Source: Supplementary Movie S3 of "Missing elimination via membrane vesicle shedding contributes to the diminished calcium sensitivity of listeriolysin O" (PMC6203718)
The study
The authors apply bacterial pore-forming toxins, listeriolysin O (LLO, from Listeria monocytogenes) or pneumolysin (from Streptococcus pneumoniae), to primary mixed mouse glial cultures (astrocytes and microglia from newborn C57BL/6 mice). They ask how extracellular calcium affects cell lysis, the behaviour of the plasma membrane and the amount of toxin on it.

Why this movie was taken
It is the LLO condition with calcium (2 HU/ml LLO, 2 mM calcium), one of four movies combining two toxins with calcium present or absent. Membranes are stained with CellMask Deep Red, shown in greyscale; the toxin itself is not labelled. Live confocal imaging (63x oil objective), shown as a single-panel z-plane reconstruction, i.e. a side view; the cell layer appears to be at the bottom and the medium above. Fields analysed in the paper were 60 × 10 µm, which fits the shape of this frame, but no scale bar or clock is printed. 20 frames; the frame interval and moment of toxin addition are not stated for the file. The related figure compares 0 and 5 min after toxin.

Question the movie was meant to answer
Does the stained membrane at and above the cell surface change during LLO exposure with calcium present, and if so how, when and where?

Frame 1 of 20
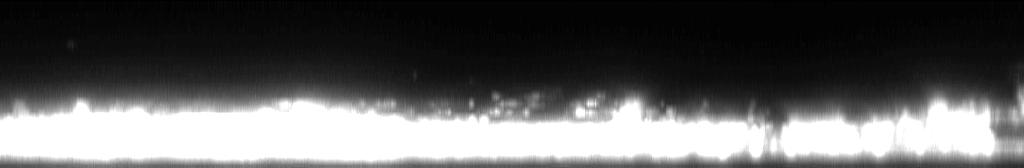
These primary mouse astrocytes, with microglia among or on top of them, form a thin adherent sheet, seen edge-on with culture medium above. Their plasma membrane normally keeps cytosolic calcium roughly ten-thousand-fold below the 2 mM outside. LLO binds cholesterol in that membrane and assembles into rings that open large pores, so calcium should rush in. In other cells, this influx triggers repair: annexins seal off damaged patches, lysosomes fuse with the surface, and ESCRT proteins help shed toxin-bearing membrane as vesicles. The movie asks whether these glia visibly remodel or release membrane when calcium is available; without labelled toxin, it cannot show where the pores lie.

At this point the glia still form a mostly continuous layer, with narrow gaps toward one end that are probably cell borders or spaces between processes. CellMask saturates the layer, so internal membrane changes would be hidden and the upper surface is the informative part. That surface is mostly smooth, with a few low mounds, probably ruffles or raised cell parts. Over the middle of the sheet, small stained puncta already sit just above the cells; they could be fine protrusions, debris or vesicles already shed. Because the time of toxin addition is unknown, they serve as a baseline rather than evidence of a toxin response.

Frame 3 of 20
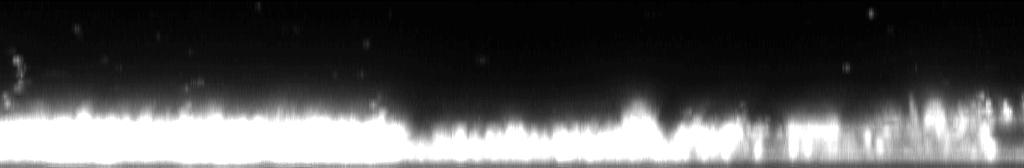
The glial sheet dims and its upper surface becomes uneven, in what may be the first visible response to LLO. The puncta over the middle disappear within one frame, as the surface beneath becomes scalloped and notches form beside the thicker region and the central mound. A downward shift of the whole sheet by about 0.2 µm explains part of this drop, but not the notches. At the gapped end, the layer fades progressively and breaks into patches; thin processes may be retracting or losing membrane, though bleaching and falling glare from saturated neighbours would also thin the signal there first. The thick region keeps most of its height, though small bumps now roughen its surface.

More puncta appear in the medium, widely scattered, along with a short chain above the outer end of the thick region. Calcium-triggered shedding of toxin-damaged membrane would probably produce such particles, and bumps are plausible sites of release, but no budding is resolved. The original puncta's sudden loss fits loosely attached material being swept away, possibly by fluid addition, so some particles may simply be dislodged debris.

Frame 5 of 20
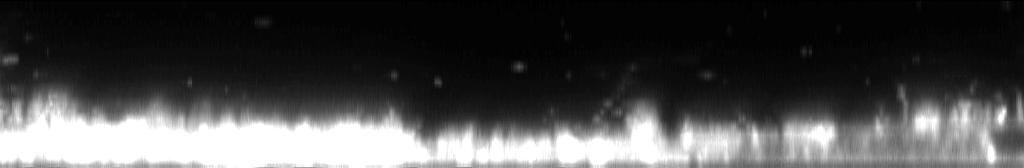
The glia are now remodelling or releasing membrane at their upper surface while the sheet's CellMask signal keeps falling. At the outer end of the thick region, slender fingers and a chain of puncta give way to a broader fringe of faint, raised membrane that reaches about 4 µm along the cell by frame 5 (taking the field as 60 µm wide), while the bright layer beneath becomes shallower and its edge uneven. A second chain appears above the notch beside the central mound, and one then lies on the mound's other side; whether it is the same chain is unclear. Such chains could be vesicles strung along thin membrane tethers, as toxin-triggered shedding might produce. However, the puncta sit one above another in successive optical sections about 0.45 µm apart, so a single particle drifting during the scan would leave the same trail, and no bud is seen detaching. Isolated particles change position every frame, fitting free drift in the medium.

Beyond the notch, the formerly saturated patch dims while largely keeping its height. That makes retraction, suggested earlier, less likely there than dye or membrane loss, or bleaching. Saturation would reveal even uniform fading first in thinner regions, so this pattern need not mean these cells are more vulnerable to LLO.

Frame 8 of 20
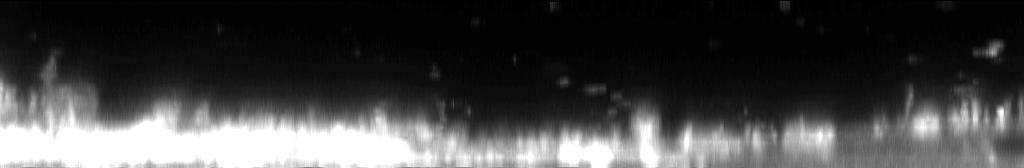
The glia keep raising thin membrane from their upper surface, and the thick region now starts to spread. At its outer end, the faint fringe extends to about 5.5 µm while the saturated layer beneath it becomes slightly shallower, so membrane may be lifting off as blebs or thin sheets, though dye loss or bleaching could also lower that layer. A wisp rises from this fringe at the end of the interval; seen only once, it could be extruded membrane or a passing aggregate. At the opposite, inner flank, grainy membrane begins to fill the notch in the last frame, with puncta just above it, as a cell edge protruding or swelling over its low neighbour would do.

The chain beside the central mound seems to swing over it, stack above it, then lean away again, staying nearby while other particles scatter. Vesicles on a flexible tether would do this, but no stalk is visible, and one moving particle sampled at successive depths could mimic a chain, so tethering is only a possibility. A slender projection at the gapped end holds its place. The thin layer there keeps fading but the projections do not collapse, which weakens the earlier suggestion of retraction.

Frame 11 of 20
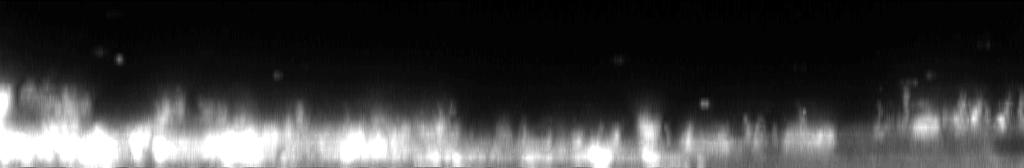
The glia in the thick region are now spreading sideways and putting up membrane along much of their upper surface. The inner flank advances about 2.5–3 µm over the low neighbouring cells by frame 10, filling the former notch with dim, grainy membrane about 1.5 µm high, and it stays there; a protruding or swelling cell edge would produce this. Low bumps rise into taller lobes within one frame and then mostly hold their height, while narrow, finger-like projections sharpen nearby. The whole sheet brightens briefly at that frame, which exaggerates the rise, but several lobes gain more than the rest of the sheet. The once-saturated layer beneath splits into patches separated by dimmer gaps. Membrane may be moving from the cell body into blebs or folds, perhaps as calcium entering through pores weakens the cortex; in other cells, calcium influx reorganises the cortex and promotes blebbing [PMC9865450]. However, falling glare could also unmask existing folds.

The fringe at the outer end persists, while its wisp shrinks to a short stub and is then lost. The chain beside the central mound breaks up into scattered puncta and a brief faint cloud, then disappears, which fits passing material better than a lasting tether. Free particles become sparser, so released membrane is not visibly accumulating in this plane.

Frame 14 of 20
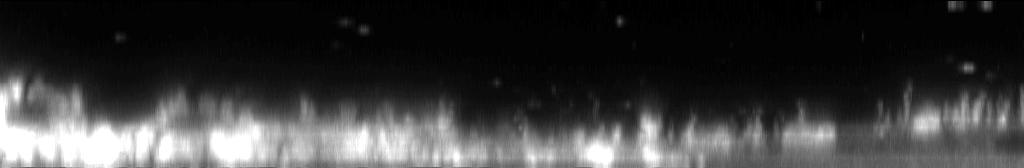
The glia now mostly hold the raised membrane, while its lobes and fingers creep together along the sheet. Those of the thick region keep roughly their height, and one finger broadens into a close pair early in the interval and stays that way. The most distinct finger moves about 0.3 µm toward the low cells, and some other lobes shift the same way by smaller amounts, while projections at the gapped end stay in place, so the creep belongs to these cells rather than to the stage. Pneumolysin, a related toxin, displaces and retracts cultured astrocytes [PMC3210454]; the creep may be a small version of that, but ordinary motility would look the same. The lobes' persistence fits stable folds or stalled blebs better than cycling blebs, which in other cells usually retract within a minute or two, but the unknown frame interval limits that comparison. The fringe at the outer end keeps a brighter rim over a dimmer core, as an inflated bleb or overhanging fold would, while the layer below loses more saturation and the fringe's inner margin pulls back slightly.

Over the low cells beside the central mound, small faint puncta accumulate step by step close to the surface, so the earlier thinning of free particles was not a lasting trend. Local vesicle shedding could supply them, but no bud detaches and drifting debris remains possible.

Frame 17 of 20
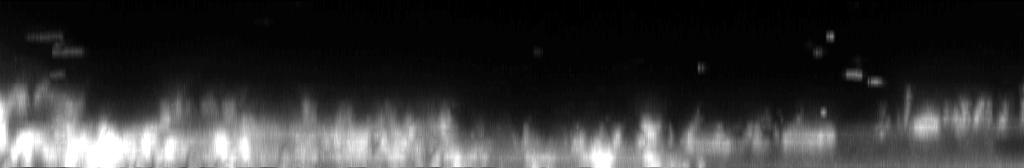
The glia keep most of their raised membrane in place, and only the outer end of the thick region remains clearly active. A wisp rises there well above the fringe and is gone one frame later, leaving the fringe's rim and dim core largely intact. An earlier wisp also came and went here, so repeated brief extrusion from this cell now seems more likely than a chance passing aggregate. Streak-like particles hover just above it for three successive frames; they could be released or loosely tethered membrane, but they appear before the wisp, and no detachment is seen. By frame 17 the saturated layer beneath the fringe has also rounded into a dome, with a dim cleft opening between it and the bright membrane at the field's edge, so the cell body itself is starting to change shape or shift.

Over the low cells, the puncta thin out until almost none remain, so the build-up I described was temporary and they probably drifted off or left the plane. The lobes' sideways creep has nearly stopped, and lobes, fingers and the projections at the gapped end persist while the layer beneath keeps losing saturation. The cells therefore show no wholesale collapse, although this dye cannot reveal whether they are permeabilised or resealed.

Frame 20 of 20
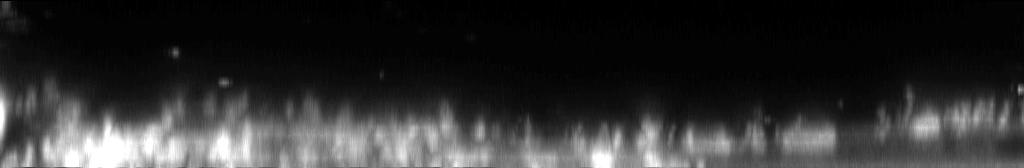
The glia at the outer end of the thick region are still losing or moving stained membrane, while the rest of the sheet largely holds its shape. Beneath the fringe, the domed, saturated patch splits in two and sinks step by step, and the dark gap widens between it and the bright membrane at the field's edge. The gap loses about 60% of its signal over these frames, against about 15% in the body of the thick region, so bleaching alone cannot explain it. The bright membrane at the edge also fades low down, near the substrate, while staying bright higher up. The cell may be retracting, shedding membrane or shifting out of plane. The fringe's rim separates into distinct fingers, which makes my single inflated bleb less likely than folds or projections.

Streak-like particles multiply above this cell, then dwindle to a faint cloud farther up. They may be released membrane smeared by motion during scanning, but no detachment is seen.

Elsewhere, lobes and projections persist as the layer dims slightly. With calcium present, this movie therefore shows uneven, lasting surface remodelling without wholesale collapse; it suggests shedding but does not demonstrate shedding or repair.

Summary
Glial plasma membrane holds cytosolic calcium far below the 2 mM outside. LLO pores should let calcium in, which in other cells can trigger both repair and membrane shedding. Frame 1 shows a nearly continuous saturated sheet with puncta above its middle. By frame 3 those puncta are gone, the surface is notched and the gapped end has faded into patches. By frame 5 a faint fringe rises from the outer end of the thick region and a chain of puncta stands beside the central mound. Between frames 8 and 10 the thick region's inner flank spreads about 2.5–3 µm over its low neighbours (taking the field as 60 µm wide) and stays there. By frame 11 lobes and fingers cover much of the thick region, while the chain has dispersed. They largely persist to frame 20, creeping toward the low cells by up to about 1 µm, mostly before frame 14, as the layer beneath keeps dimming. After that only the outer end stays clearly active: wisps appear at frames 8 and 16, and its bright patch domes by frame 17, then splits and sinks, opening a gap by frame 20. The sheet remains attached, but whether its cells are permeabilised or resealed is unknown. The frame interval is not given, so no rates follow.

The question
Partly answered. The stained surface does change during the recording: it becomes notched by frame 3, fringed at the outer end by frame 5, extended at the inner flank by frame 10 and lobed over the thick region by frame 11, and this relief lasts to frame 20. Particles above the cells come and go without steady accumulation: about 1 is detected in frame 1, 20 in frame 5, 4 in frame 12, 13 in frame 15 and 6 in frame 20. No bud is seen detaching, so shedding is suggested rather than shown, and the chains of puncta may be single particles caught at successive depths. Early saturation may have hidden existing folds. General dimming is not evidence of membrane loss: a companion recording loses about half its unsaturated signal while its cell outlines stay in place. The movie cannot by itself attribute the changes to LLO or calcium: toxin addition is undated, the companion files do not state their conditions, and there is no toxin-free control.

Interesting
First, the outer-end cell keeps remodelling after its neighbours settle (frames 14–20). It may be a different cell type, perhaps a microglial cell, or carry more pores. I am fairly sure of the difference, but not of its cause. Imaging labelled LLO with a permeability dye, then staining for Iba1 and GFAP, would test this.

Second, slender projections at the gapped end hold their positions from about frame 8 to frame 20, while the lobes of the thick region creep. They may be actin-supported filopodia or retraction fibres, implying that some cortex survives exposure. Their persistence is clear; their identity is a guess. A live actin reporter and actin inhibitors would help.

Third, the inner flank of the thick region spreads over the low cells within about two frames and does not pull back. This could be a lamella, a swelling cell edge or a stalled bleb; the spread is clear, its nature is a guess. In other work, pneumolysin displaced and retracted cultured astrocytes, and actin depolymerisation stopped the displacement [PMC3210454]. A cytosolic volume marker with a live actin reporter, plus vehicle-only controls, could separate these.

